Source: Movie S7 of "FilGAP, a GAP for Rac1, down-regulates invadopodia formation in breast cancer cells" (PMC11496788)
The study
The authors use cultured breast cancer cells on gelatin to ask whether FilGAP, a GTPase-activating protein for the small GTPase Rac1, has a role in invadopodia, the actin-rich protrusions with which tumour cells degrade extracellular matrix.

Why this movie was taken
It is one of a set comparing cells expressing GFP alone, GFP-FilGAP constructs or GFP-Rac1. Here a rat mammary adenocarcinoma cell (MTLn3) was co-transfected with mCherry-cortactin and GFP-Rac1 for 24 hours, seeded on gelatin, serum-starved for 3 hours, then given 50 ng/ml EGF and imaged immediately at 37°C with a 100× objective. The single greyscale panel shows mCherry-cortactin; cortactin is a core component of invadopodia, and the authors use its spots to score them. The GFP-Rac1 channel is not shown. One frame every 2 min for 1 hour; the printed clock reads hours:minutes, 00:00 to 01:00. Scale bar 10 µm.

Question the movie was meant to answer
How does the cortactin distribution, including any spots, behave over the hour after EGF in a cell overexpressing Rac1?

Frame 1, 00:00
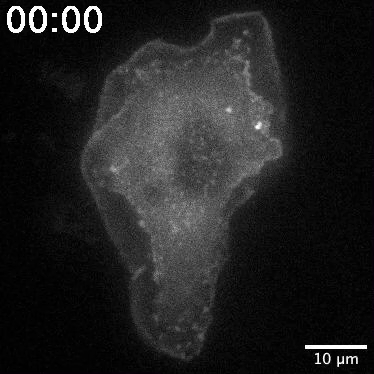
This cell is choosing between two cortactin-based actin structures: flat sheets at its edge and invadopodia on its underside. Cortactin binds Arp2/3 complex and stabilises branched actin. In other work, EGF makes cortactin, N-WASP, cofilin and Arp2/3 gather into invadopodium precursors within seconds; Tks5 then stabilises them, and tyrosine phosphorylation of cortactin lets some mature to degrade matrix (PMC5099927). Rac1, acting through WAVE, builds lamellipodia, and its effect on invadopodia has been reported both ways: Trio–Rac1–PAK1 signalling to cortactin disassembles them (PMC5388532), yet active Rac1 is also needed for their formation in some breast cancer cells (PMC10920093). FilGAP turns Rac1 off, so excess Rac1 tests the opposite condition, although GFP-Rac1 is not shown and its expression does not tell us how much is GTP-bound.

At the start of imaging, the cell already has broad, thin margins around much of its perimeter, rimmed by a fine cortactin line, as expected of lamellipodia. Overexpressed Rac1 probably contributes, but EGF has just been added and could have begun to act. Most cortactin is diffuse in the thicker cell body and lower over the nucleus. Only two compact spots stand out, both beside the nucleus toward one flank; fainter puncta lie along the inner border of the thin margins and in the narrow end. The bright spots are candidate invadopodia, but vesicles or aggregates would look similar, and without a gelatin signal their degrading activity is unknown.

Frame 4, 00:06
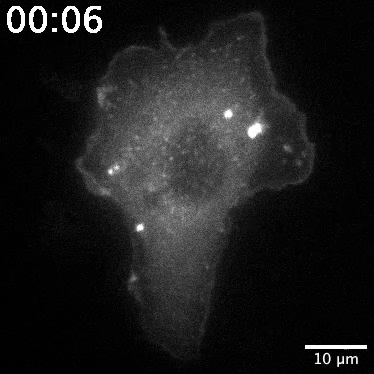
The cell is loading cortactin into a few fixed sites on its underside while remodelling its edge, so excess Rac1 has not prevented the early invadopodium-like response to EGF. The two spots beside the nucleus brighten and enlarge sharply by 00:02 and persist to 00:06. Faint foci on the opposite flank also strengthen: one is bright by 00:02, then dims and resolves into a close pair, and another becomes compact from 00:04. This speed fits EGF-driven Arp2/3 actin assembly at precursors, several of them apparently already seeded. The near-nuclear spots shift only about 1 µm as the margins move, which favours substrate-anchored structures over roaming vesicles, though focus drift could alter their brightness.

Meanwhile, the flank nearest the bright spots pushes out a sheet by about 5 µm, probably Rac1-driven, while the sheets on the opposite flank largely withdraw between 00:02 and 00:04. Protrusion is therefore being redistributed, and the puncta bordering the old margins mostly disappear.

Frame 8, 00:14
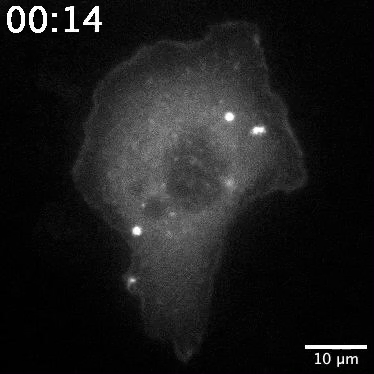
The cell is now sorting its cortactin sites: a few become durable while others turn over in minutes. Both spots beside the nucleus and the compact one where the narrow end begins persist to 00:14. The smaller near-nuclear spot and the narrow-end one stay within about 0.3 µm of their places relative to debris outside the cell while the edge is reshaped around them, which strengthens the case for substrate-anchored, invadopodium-like structures. The larger near-nuclear site changes size and resolves into two lobes, probably continuing Arp2/3 actin turnover. By contrast, the pair on the opposite flank fades by 00:08, yet one compact focus flashes at the outer member's place at 00:12 and is gone at 00:14, so a seed may outlast its actin. A new focus beside the nucleus appears at 00:08, peaks around 00:10 and is diffuse by 00:14. Such brief loading fits precursors that fail to stabilise, perhaps helped by Rac1–PAK signalling, though defocus could contribute.

Lamellipodia remain active: the sheet near the bright pair collapses into a folded, punctate lobe by 00:08–00:10, then re-spreads by 00:14, while the opposite flank rebuilds a smooth, cortactin-rimmed margin. The flickering cluster along the narrow end sits on a curled edge, as a ruffle would, but it lights up from 00:10 to 00:14 within about 0.5 µm of one place, so it could equally be a precursor near the edge.

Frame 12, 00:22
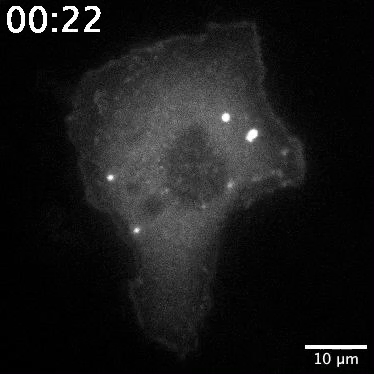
The cell is reloading an old cortactin site as others fade, so its invadopodium-like sites remain excitable at 20 min after EGF despite excess Rac1. A compact focus on the flank opposite the bright pair appears between 00:18 and 00:20 and is still there at 00:22, as fast local Arp2/3 assembly would produce. It lies within about 0.5 µm of the place where a focus lit up at 00:02–00:06 and again at 00:12, once the slow drift of debris outside the cell is allowed for, so a retained seed is more likely than a new site. Both near-nuclear sites persist; the larger keeps changing lobes and orientation, suggesting ongoing actin remodelling. The focus at the start of the narrow end dims but stays in place.

The cluster at the edge of the narrow end now looks more like short-lived precursors than a ruffle: as the margin spreads past it, it resolves into a nearly stationary pair, peaks around 00:18 and is gone by 00:22, although a fold remains possible. The weak focus beside the nucleus also survives.

Lamellipodial cycling continues independently: the sheet beside the bright pair folds into a punctate lobe by 00:20 and partly re-spreads, while the opposite flank advances a broad, thin sheet.

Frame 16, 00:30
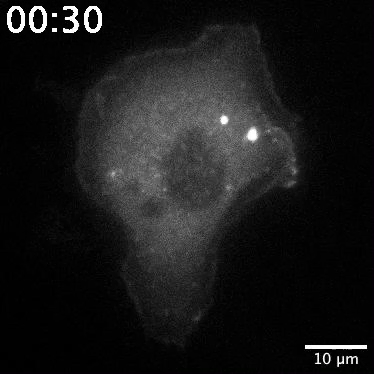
The cell is switching its weaker invadopodium-like sites while the two near-nuclear ones stay strongest, and it begins to draw in its narrow end. The focus at the start of the narrow end, present since about 00:04, is still visible at 00:28 but missing at 00:30. The focus on the opposite flank dims from 00:26; at 00:28 a second, slightly brighter one lights up about 2.5 µm inward of it, and by 00:30 both give way to one faint spot between them. Branched-actin disassembly would explain the losses; Rac1–PAK signalling to cortactin is one possible cause, but ordinary turnover is another.

The larger near-nuclear site keeps reshaping, from compact to two-lobed to a single mass. Its smaller neighbour almost vanishes at 00:28 and returns in place by 00:30 while the larger stays bright, so a whole-field focus shift is unlikely. The seed may persist while its actin fluctuates, or the structure may move vertically; one missing frame therefore does not prove loss.

Lamellipodia keep cycling: the sheet beside the pair draws in at 00:24 and re-spreads, then curls into a punctate lobe, while the opposite flank ruffles and retracts to a smooth rim. The thick cytoplasm of the narrow end pulls back about 4 µm, mostly by 00:26, probably the start of tail retraction.

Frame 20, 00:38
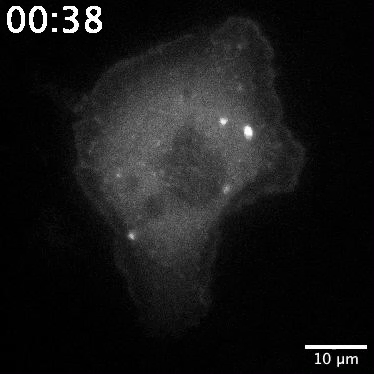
The cell is reloading cortactin at sites that had faded, so its invadopodium-like structures seem to flicker on lasting seeds. The focus at the start of the narrow end is bright again at 00:32, about 0.5 µm or less from its old place once debris drift is removed, dims at 00:36 and partly recovers by 00:38, so its absence at 00:30 was not dismantling. On the opposite flank, the inner of the two places seen at 00:28 sharpens at 00:32, and both are bright at 00:34–00:36, but only one weak spot remains at 00:38. Probably a scaffold such as Tks5 stays anchored while Arp2/3 actin assembles and disassembles. Sites brighten out of step, which argues against whole-field defocus, though local vertical movement remains possible.

Both near-nuclear sites persist, the larger still reshaping, and the weak focus beside the nucleus strengthens slightly. Meanwhile, the curled sheet near them re-spreads by 00:34 and stays flat, so lamellipodial activity and cortactin reloading coexist. The narrow end keeps shortening: its outer margin draws back by about 4 µm, as a retracting tail would.

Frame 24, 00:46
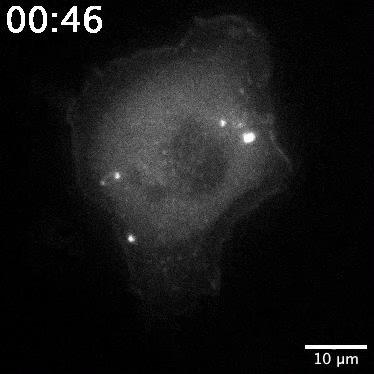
The cell keeps its strongest invadopodium-like sites loaded with cortactin, fires two weaker ones alternately, and pulls in its narrow end. On the flank opposite the bright pair, the weak inner spot gives way at 00:40 to a bright streak at the outer site, with a faint tail pointing inward. At 00:42 only a dim outer spot remains; by 00:44 a compact focus is back at the inner site, and both spots are visible at 00:46. Relative to debris outside the cell, each recurs within about 0.7 µm of its earlier place, the two staying about 2.4 µm apart, so two neighbouring seeds firing out of step explain this best. A short actin-driven vesicle movement could still account for the single streak.

The near-nuclear pair and the narrow-end focus persist in place. The larger site still reshapes, and faint puncta appear beside it from 00:44, possibly new precursors. The weak focus beside the nucleus fades and is no longer evident from 00:44.

The thick cytoplasm withdraws from the narrow end by about 4–5 µm, leaving a thin, dim margin with faint puncta. This is probably actomyosin-driven tail retraction, though no contractility marker is shown. Lamellipodia also keep cycling: the sheet beside the pair spreads by 00:42–00:44, then draws back into a cortactin-lined fold by 00:46.

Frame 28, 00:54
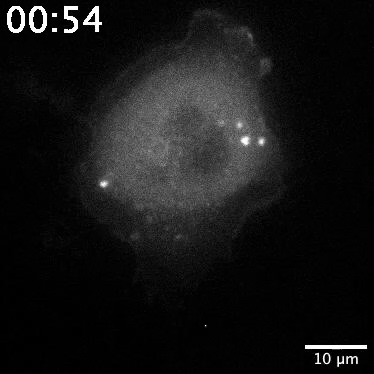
The cell is adding invadopodium-like sites near its larger near-nuclear one while its body gathers away from the narrow end, so precursor assembly is still possible almost an hour after EGF despite excess Rac1. The faint puncta seen there since 00:44 give rise to a compact focus by 00:48, and another appears about 3 µm toward the edge at 00:50. This outer focus brightens in place to 00:54, which favours local Arp2/3 assembly over a fragment splitting from the larger site, although the larger site does shrink by 00:54.

Established sites keep flickering: the smaller near-nuclear one vanishes at 00:48, is bright at 00:50–00:52, then nearly gone. The narrow-end focus has been faint or missing since 00:48; the thick cytoplasm is now withdrawing past its place, so it may have lost its cortactin supply rather than only its actin. On the opposite flank, the two spots weaken by 00:52, then the outer one flares at its old position, supporting two fixed seeds over a moving vesicle.

The margin of the narrow end draws back about 5 µm, leaving a dim skirt with faint puncta. Lamellipodia cycle in parallel: the sheet beside the cluster spreads to a smooth cortactin-lined rim by 00:50, then withdraws, leaving small ruffles by 00:54.

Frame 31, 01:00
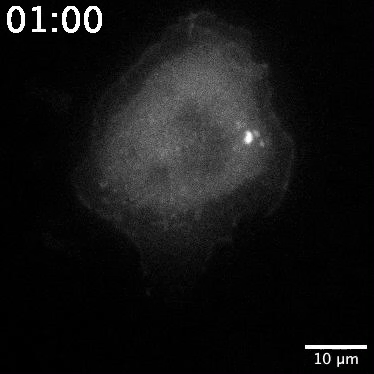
The cell ends the hour more compact and still cycling cortactin through a few invadopodium-like sites, and now even its strongest site proves intermittent. The larger near-nuclear site is bright at 00:56, almost empty at 00:58, and a bright, elongated mass by 01:00, less than about 1 µm away. Rapid loss and rebuilding of Arp2/3 actin on a retained seed would explain this. Neighbouring foci and cell margins remain resolved at 00:58, so defocus alone is unlikely, though local vertical movement is possible as the body rounds up.

The newer sites weaken: the outer focus resolves into a close pair that dims nearly in place, and the focus beside the larger site fades by 01:00. The opposite-flank spot declines to a faint trace, while no bright narrow-end focus returns. Diffuse cortactin hardly dims, so bleaching does not explain these losses.

Meanwhile, the sheet beside the cluster re-spreads behind a cortactin-lined rim, and only a thin, dim remnant of the narrow end is left. In this cell, Rac1 overexpression therefore permits both lamellipodia and a few unstable cortactin sites. The study's GFP-only cell (Movie S4) also carries few spots, most of which come and go, and has lost its bright ones by 00:58, so the instability cannot be attributed to Rac1, and without a gelatin signal their degrading activity cannot be judged.

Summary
This cell divides cortactin, which stabilises Arp2/3-branched actin, between lamellipodia and compact, invadopodium-like sites. Other work shows that EGF promotes both, while Rac1 builds lamellipodia and has been reported both to dismantle invadopodia through PAK1 (PMC5388532) and to support their formation (PMC10920093). Two spots beside the nucleus and broad lamellipodia are already present at 00:00. The spots brighten sharply by 00:02, and from 00:04 another strong site sits where the narrow end begins. Cortactin then comes and goes at fixed places: a site on the opposite flank lights up at 00:02–00:06, 00:12, 00:20–00:28 and several times later, a second one beside it joins from 00:28, and new foci form near the larger near-nuclear site from 00:48 to 00:54. That site nearly empties at 00:58 and refills by 01:00, when it is the only strong one left. Meanwhile, the sheet beside it repeatedly spreads and folds, and the cell withdraws its narrow end and becomes more compact. The sites probably represent actin assembling and disassembling on lasting seeds, although vertical movement could contribute to the flicker.

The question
The movie answers this partly. It clearly describes one cell: cortactin remains mostly diffuse or at the cell edge, with about three to six bright spots in most frames. These strengthen at 00:02–00:06, some recur in place for much of the hour (00:14, 00:30, 00:46), and new ones still appear at 00:48–00:50, but only one strong spot remains at 01:00. Excess Rac1 therefore did not abolish spot formation or hold all spots stable. The spots are not fewer than in the study's GFP-only cell (Movie S4), which shows up to about three at a time, usually one or two, and has lost its bright ones by 00:58. Neither the small number nor the late decline thus points to suppression by Rac1. Bleaching is also unlikely, since diffuse cortactin dims by only about 10%. With one cell each, no active-Rac1 levels and no gelatin signal, the movie cannot show suppression, promotion or degradation.

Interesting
1. Neighbouring sites lose and regain cortactin out of step, at the same places (00:28–00:34, 00:56–01:00). All drift about 2–3 µm over the hour, but debris outside the cell drifts equally; relative to it, four tracked sites recur on average within about 0.3 µm, and never more than 0.7 µm away. A retained scaffold, anchored to the gelatin, could nucleate repeated actin bursts. I am confident in the fixed places and the flicker, less so in the scaffold. Faster confocal stacks of Tks5, actin and cortactin would test this.

2. The thick cytoplasm of the narrow end draws back by about 15 µm after 00:20, most of it after 00:30, and the thin margin follows, while the opposite end holds or advances slightly (about 2 µm against the debris). This could be tail retraction driven by RhoA and myosin, and the narrow-end cortactin site is lost as the body withdraws past it. I am sure the thick part withdraws; a dim, thin remnant stays behind. A membrane marker and ROCK inhibition would test this.

3. The sheet beside the strongest sites folds or draws in near 00:10, 00:20, 00:24, 00:30, 00:40, 00:46 and 00:54. It could reflect recurrent Rac1 activation or weak adhesion. The cycling is clear, but it has no regular period that I can see, and any link to the spots is uncertain. A Rac1 biosensor imaged with cortactin could test both.

